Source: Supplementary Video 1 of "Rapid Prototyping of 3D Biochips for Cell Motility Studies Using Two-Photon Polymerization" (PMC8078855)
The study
The authors build microfluidic chips with laser-written polymer (SU-8) constrictions between two reservoirs, one for seeding cells and one for collecting them, and test how cells behave under tight confinement.

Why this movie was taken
It is the overview recording of the proof-of-concept assay. The cells are NG108-15, a mouse neuroblastoma x rat glioma hybrid line, unlabelled, on an untreated chip, with regular medium in the collecting chamber. Imaging began one day after seeding. Single phase-contrast panel, 10x objective. The row of funnels, each followed by a narrow tunnel about 40 µm long, crosses the middle; tunnels are 3-7 µm wide, and suspended cells average about 15 µm across. The reservoirs are not labelled; the seeded side is presumably at the bottom. Images were taken every 5 min; the printed clock runs from 00:00 to 55:20 h. Some file frames may be duplicates. Scale bar 100 µm.

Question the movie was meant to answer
How do NG108-15 cells behave at and around narrow, rigid constrictions over about two days, and does this change with cell density?

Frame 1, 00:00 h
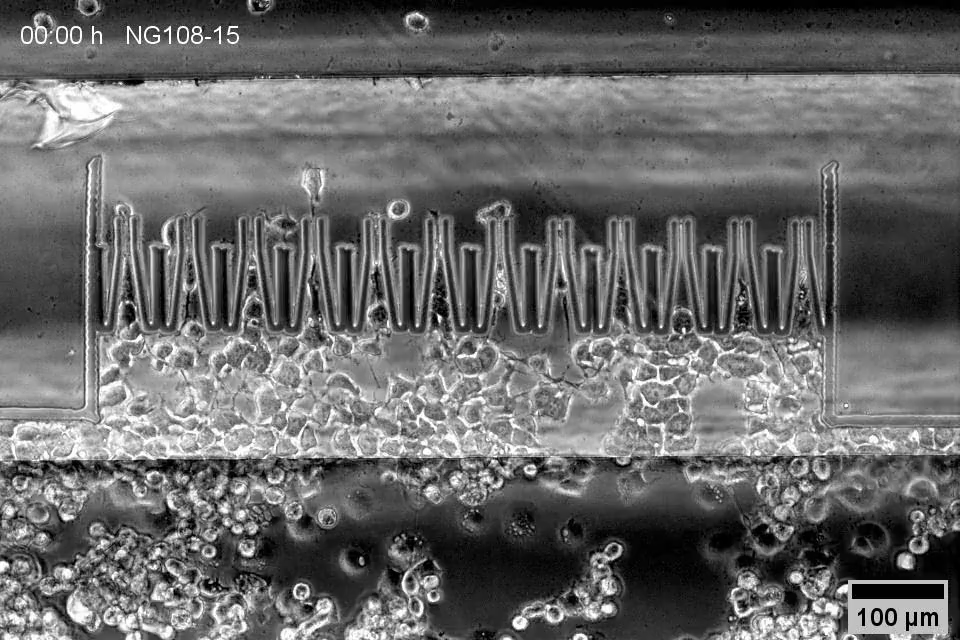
NG108-15 cells have already settled into a patchy sheet in front of the constrictions, and some have begun to occupy them. These neuroblastoma-glioma hybrids divide readily, adhere to a substrate and can extend neurite-like processes. To pass, a cell about 15 µm across in suspension must push a process into a rigid 3-7 µm tunnel, then pull its body through. In other confined cells, actin protrusion and myosin contraction drive this, and the large, stiff nucleus usually sets the limit. With regular medium in the collecting chamber, no added attractant is described, so crowding, division and random exploration may supply most of the push.

One day after seeding, flattened, polygonal cells pack side by side below the funnels, but bare patches still leave room to spread. Thin processes cross some gaps, and several funnels hold cells drawn out into the taper, while others sit rounded at the mouth. Many cells in the presumed seeding reservoir remain round, phase-bright and clumped, probably loosely attached, though some may be dividing or dying. A few cells already sit at tunnel exits, one trailing a tail toward its tunnel. They probably crossed earlier, but loading flow could also have carried them. A still frame cannot distinguish migrating cells from trapped ones.

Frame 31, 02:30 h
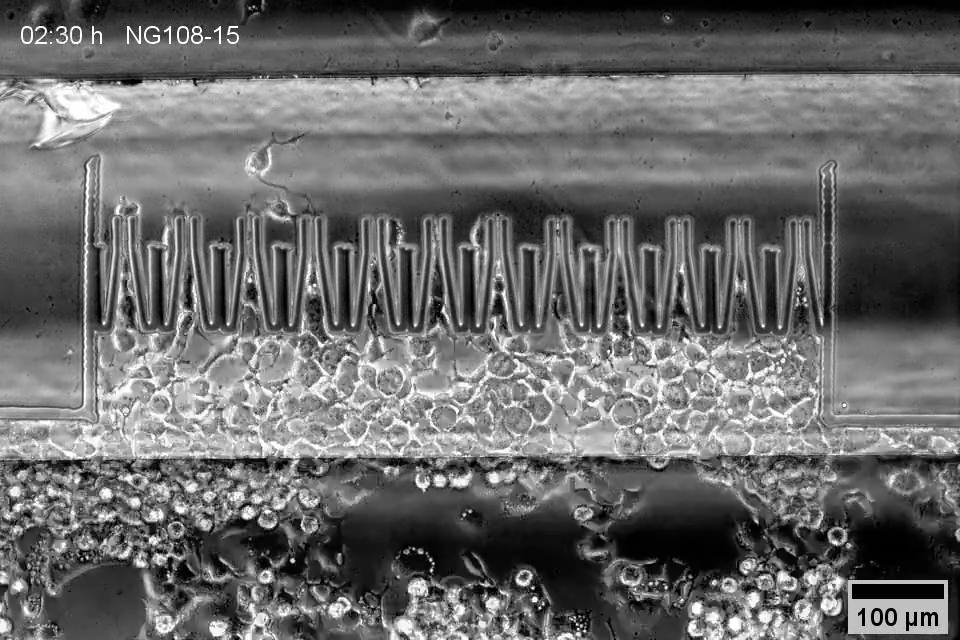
The NG108-15 cells are closing their sheet and probing the funnels, so crowding at the entrances rises. Most bare patches in front of the constrictions have filled within 2.5 h as cells spread and shift into polygonal contact. That is too fast for division alone, so spreading and migration, probably including cells from the packed reservoir, must do most of it.

Funnel entry looks exploratory and reversible. One cell that sat rounded in a mouth stretches up into the taper, while a neighbouring funnel seems to lose its occupant by about 00:50 h and is later re-entered. Thin protrusions probably lead, with the nucleus lagging behind; I cannot confirm a complete passage here.

Beyond the tunnels, the tailed cell moves some 60 µm away and sideways, extending a branched leading process while a long, thin process runs back to a second cell near the exits. It is clearly motile, though that does not settle how it arrived. A round cell at another exit flattens against the outer wall, suggesting that it has attached.

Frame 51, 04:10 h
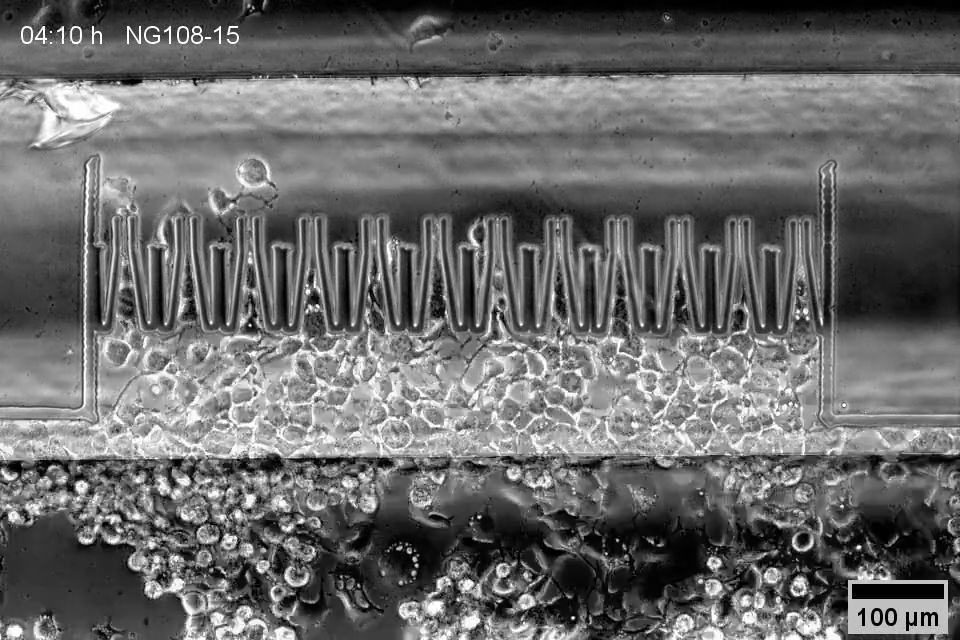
The NG108-15 cells keep exchanging places without a clear net flow through the tunnels. The sheet has closed its largest bare patches, though small gaps crossed by thin processes remain below the funnels, especially at one end of the row. Funnel cells stretch and shift within the tapers, but I cannot follow one through a tunnel.

On the far side, the motile cell draws back its branched leading process, then becomes a smooth disc about 35 µm wide between 04:00 and 04:10. This abrupt rounding fits mitotic entry, with adhesions released and the cortex stiffening, though swelling is possible until it divides. Its neighbour stays linked by thin processes. At the first exit, the attached cell enlarges and spreads beyond the wall, so it is adherent and active.

In the reservoir, flattened cells colonise the central bare floor while the clump to one side pulls back, enlarging another gap. This suggests redistribution as well as growth.

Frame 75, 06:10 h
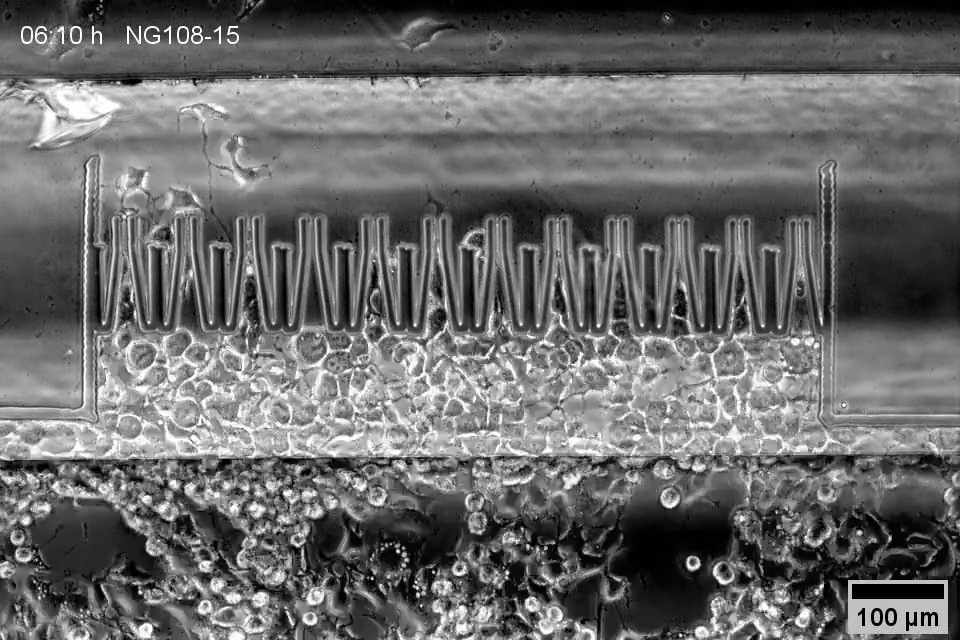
The NG108-15 cells are both dividing and exploring. The rounded cell beyond the tunnels was in mitosis: it becomes two lobes by 04:50 and its daughters flatten by 05:50. Its neighbour migrates farther into the collecting chamber, fanning out in front and paying out a thin tail back toward the exits.

Mitosis also disrupts confinement. One funnel cell with bright granules disappears between 04:50 and 05:10 as a large, granular round cell appears at that mouth. It probably backed out to round up, because a sphere about 30 µm wide cannot fit the taper. A dark bar across it suggests a metaphase plate, but it has not divided. A similar rounded cell nearby appears to split by 06:10.

From 05:30 a thin, forked process projects from a mid-row exit, probably a leading process that has threaded the tunnel ahead of its cell body. At the second exit, a cell spreads broadly onto the outer floor, adding to the group there.

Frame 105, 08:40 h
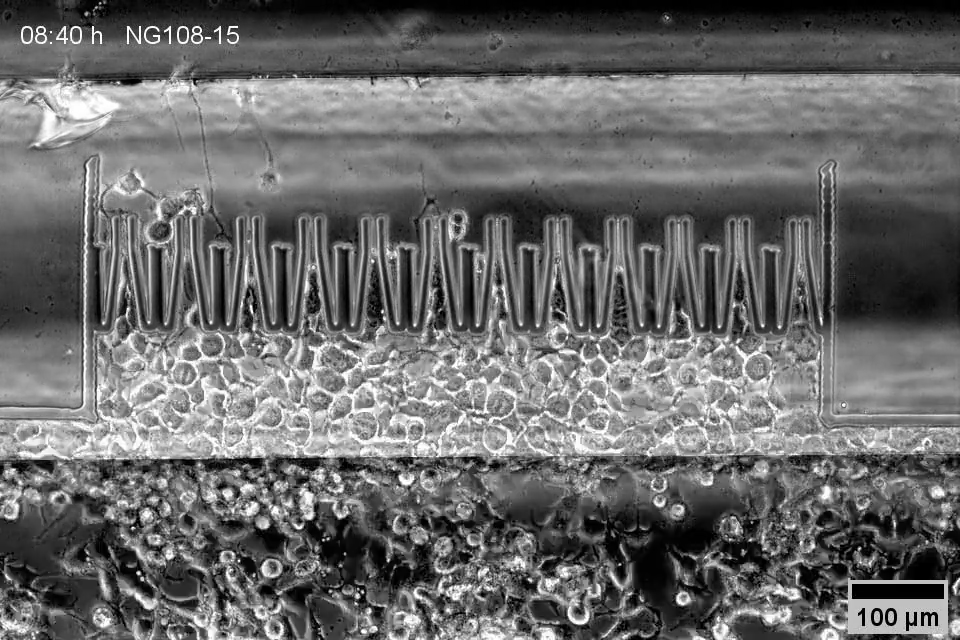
The NG108-15 cells now divide inside the funnels as well as beyond them. In the third funnel, a cell pulls its tip back from the neck, rounds in the wide base and carries dark bars, probably its chromosomes at metaphase, from 06:35 to about 07:15. By 07:35 two bodies lie stacked along the taper, and by 08:05 both stretch again. A mid-row funnel cell stays round from 06:50 and also becomes two by about 08:00. The taper therefore leaves enough room for division, and its walls may set the axis; in other cells held elongated in a matrix, the long axis predicts it (PMC4872764). One daughter then starts nearer the tunnel.

At a mid-row exit, the cell pressed against the outer wall rounds up by 07:30 and forms two lobes by 08:10, a division just outside confinement. The neighbouring forked process lengthens without a clear body following. Two cells reach the opposite edge of the collecting chamber, one still trailing a thread well over 100 µm long, probably a slow-releasing rear adhesion or neurite-like process.

Below, cells stretch from the sheet into more tapers, and flattened reservoir cells invade the larger gaps.

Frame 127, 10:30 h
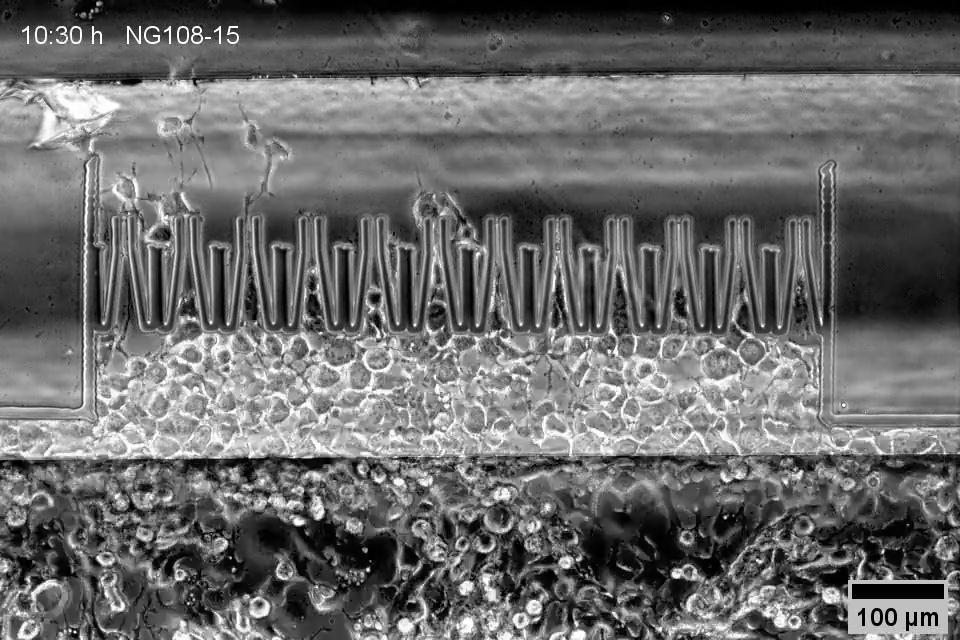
The NG108-15 cells beyond the tunnels turn out to wander rather than advance. One cell leaves the cluster at the first exits and follows the old trailing thread some 80 µm outward between about 09:00 and 10:30, roughly 1 µm/min, so the thread may guide followers. Nearby, a cell that had reached the far edge comes back by about 09:20 and joins the small round body on its tail. Such reversal is what I would expect with no attractant described.

The daughters at the mid-row exit flatten from about 09:00, and by 10:30 a large, spread cell sits over the exit where the forked process emerged. It may be a daughter or that process's owner; I saw no body pass through. At the third exit, a new thin process pushes out by about 10:20 while dark bodies fill the taper below, so it is probably a leading process.

Two neighbouring mid-row funnel cells become smooth spheres in the wide taper from about 09:40. One is two stacked bodies by 10:10, and the other shows a dark bar at 10:20–10:30, probably a metaphase plate. Such cells need not back out to divide. Gaps in the sheet and reservoir persist, so crowding remains uneven.

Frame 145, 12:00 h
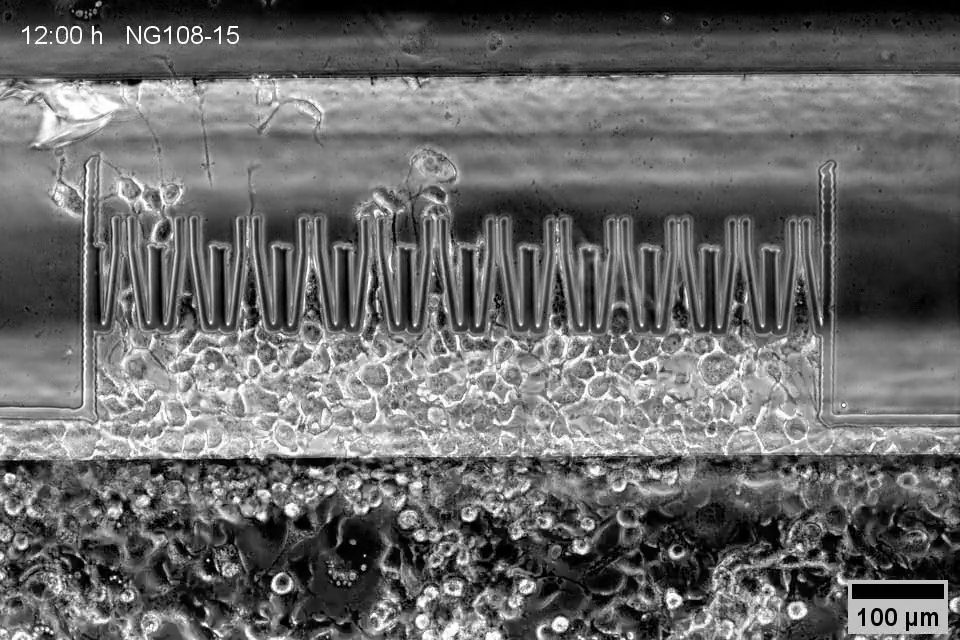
The NG108-15 cells go on dividing inside the funnels and begin to thread another tunnel. The mid-row sphere that carried a bar at 10:30 becomes two stacked bodies by 10:50–11:00, while the daughters in the neighbouring funnel have already stretched into their taper, as expected of re-adhering cells. Farther along, a cell that reached up its taper at 10:30 pulls its tip back by 11:00 and rounds in the wide base. Dark bars cross it from about 11:20 to 11:40, probably a metaphase plate, but it is still one body at 12:00. Division can therefore add cells ahead of the sheet.

At the third exit, the process touches the tail of the outward pair around 10:50. The pair runs on to the far edge, but the process stays standing in the exit, with dark bodies in the taper behind it, so it probably belongs to a cell still in the funnel.

Beyond the tunnels, a cell in the first-exit group rounds by 11:20 and two smaller cells sit there by 11:50, consistent with division. Another cell comes around the end of the side wall, and at mid-row the cluster spreads out and sideways. I cannot follow a complete passage, so division and dispersal could explain these cells.

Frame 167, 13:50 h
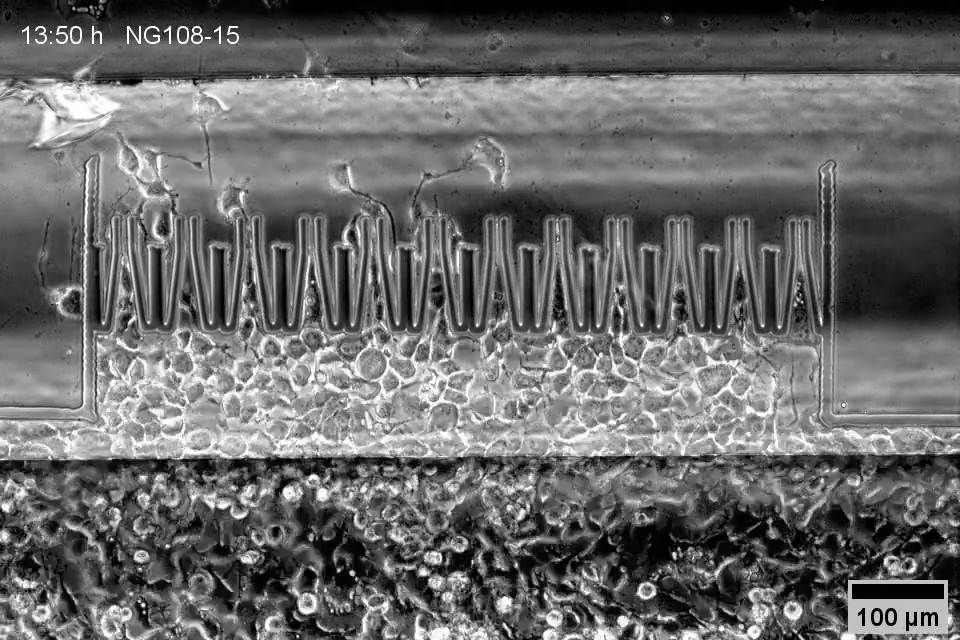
The NG108-15 cells now give the best evidence so far of a crossing. At the third exit, the leading process still stands with dark bodies behind it. From about 12:30 to 12:55 the tunnel fills with pale, bulky cell material; between 13:10 and 13:25 a body swells out at the base of the process, and by 13:50 it has spread beside the wall, still tied to the tunnel by a strand. No cell reaches that spot across the floor. Other bodies stay in the taper throughout, so one cell probably squeezed through within about an hour, long after its process. I cannot see the nucleus inside the tunnel.

The barred cell in the wide base of a funnel becomes two stacked bodies by 12:10, confirming division there, and the daughters stretch by 13:00.

Once out, cells disperse in all directions. Two mid-row cells leave on diverging paths, one with a crescent-shaped front, both trailing thin tails. The cell outside the side wall travels some 100 µm back along it, roughly 1 µm/min.

In the sheet, one cell rounds to about 35 µm by 13:00, with a faint bar at 13:30, but has not divided. Cells withdraw from the opposite corner while elongated cells fill reservoir gaps.

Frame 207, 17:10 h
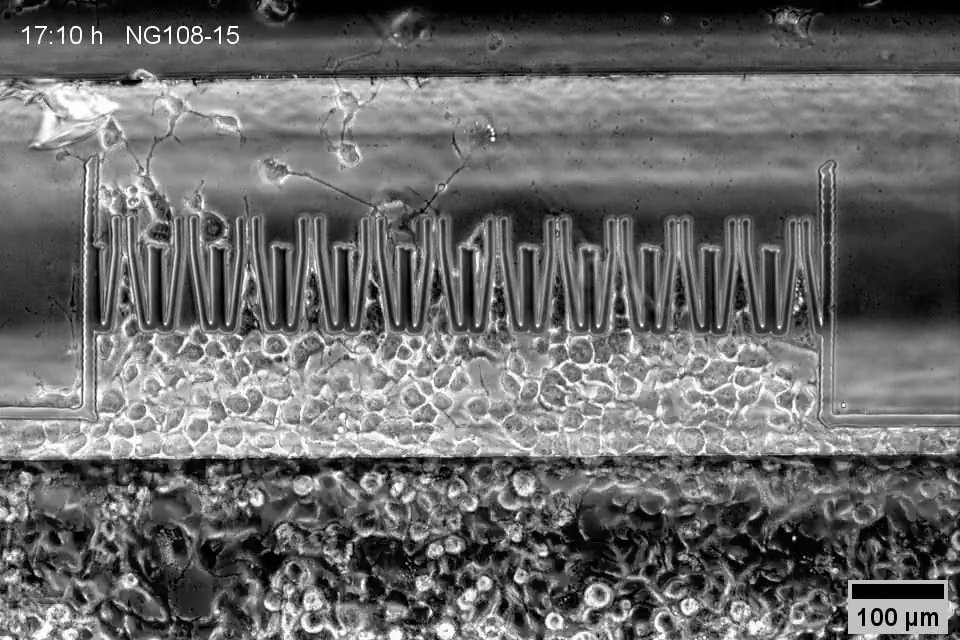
The NG108-15 cells keep dividing in open space, in the sheet and apparently under confinement. Beyond the tunnels, a trailing cell rounds into a disc by 14:20, forms two lobes by 15:30, and its daughters flatten and spread apart by 17:10, so local proliferation also raises the collected count. In one mid-row funnel, a body crossed by dark bars becomes two stacked bodies by about 15:00, then elongates, supporting mitosis within the taper. The large rounded sheet cell gives way to smaller cells by 14:20, probably its daughters.

Migration remains undirected. One mid-row cell creeps sideways, stretching its tether to over 100 µm, while its crescent-fronted neighbour becomes a faint disc with bright granules, perhaps rounding or degenerating. Other cells return from the far edge, and the side-wall cell continues to the corner.

Cells refill the emptied sheet corner while a new bare patch opens in the reservoir, so local density still fluctuates. I see no new complete passage.

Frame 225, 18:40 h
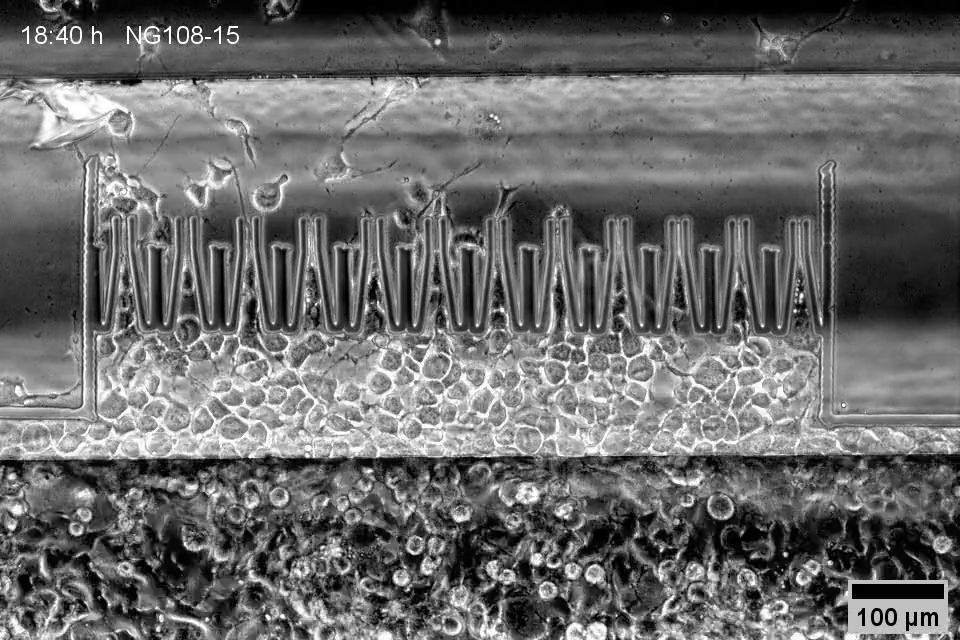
The NG108-15 cells are now probing farther along the row while those already outside divide and reverse course. At two mid-row tunnel exits that had looked empty, dark spikes appear first, then a small granular cap at one by 17:40 and a short, forked process standing in the other by 18:00. Dark bodies remain in the funnels below, so these are probably leading ends with the nucleus lagging. A cell in the recess beside the forked process also reaches over that wall, so it could have supplied part of it; I see no full passage.

Near the third exit, the cell beside the wall, probably the one that crossed earlier, rounds by 17:40, moves outward and becomes two cells by 18:40. If so, it can still divide after confinement.

The tethered cell comes back toward the exits and drifts along them, its long tail taut until 18:30 and gone by 18:40, probably released or retracted. The earlier daughters separate further, one reaching the far edge. The faint disc has not divided and only its granules stand out, so mitosis is unlikely; it may be spread very thin.

In the sheet, a large cell rounds below a mid-row funnel, possibly for mitosis, while gaps continue to shift.

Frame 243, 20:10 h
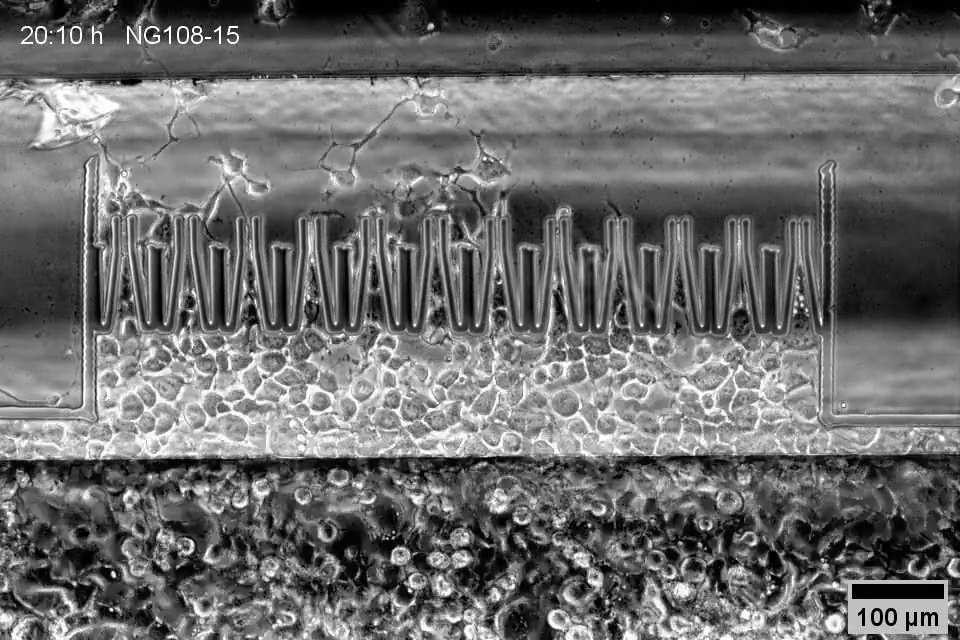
The NG108-15 cells are pushing processes into another exit while those outside divide, link up and change direction. At a mid-row tunnel that had looked empty, a thin, tapered process projects by 19:50–20:00, although no body follows, so leading ends again appear to pass well before the nucleus. The nearby granular cap stays put, perhaps because its body is held back.

Near the third exit, the returned cell, teardrop-shaped at 18:40, rounds into a sphere by 19:00 and forms two lobes by 19:20. Two process-bearing daughters still touch there at 20:10, so a migrating cell can stop, divide and resume within about an hour and a half. The first-exit cells flatten and extend long processes along the walls.

The faint granular disc becomes motile: by 19:40 its granules lie in an elongated, branched cell that moves back toward the exits, unless a neighbour picked them up.

In the sheet, a cell rounds with a faint bar around 19:20–19:40, suggesting metaphase, while cells pull apart below one funnel and another stretches into its taper.

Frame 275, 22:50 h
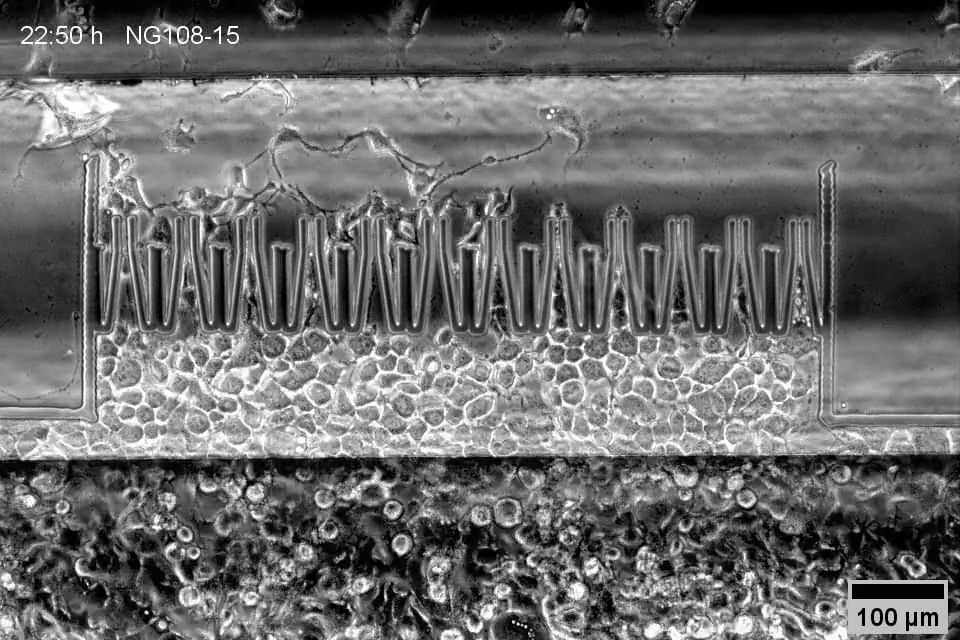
The NG108-15 cells keep dispersing outside while mitosis appears to pull one back from confinement. In a mid-row funnel, a body crossed by dark bars sits in the mouth at 21:00–21:30. By 22:00 the taper looks empty and paired round bodies lie just below it, separating by 22:50. They are probably its daughters, so a dividing cell can be lost from a funnel as well as add cells within it.

Beyond the tunnels, the granule-bearing cell crawls about 95 µm toward the unoccupied side, roughly 0.6 µm/min, its tail stretching to about 150 µm. Neighbours join through long processes into a chain, and a cell between exits rounds by 21:00 and turns phase-bright by 22:00, perhaps in mitosis, without clear daughters.

The thin process at the other exit gives way to a granular cap between 22:20 and 22:50. Its leading end has probably spread, or more cytoplasm has followed; full passage remains unproven. The sheet below looks more tightly packed.

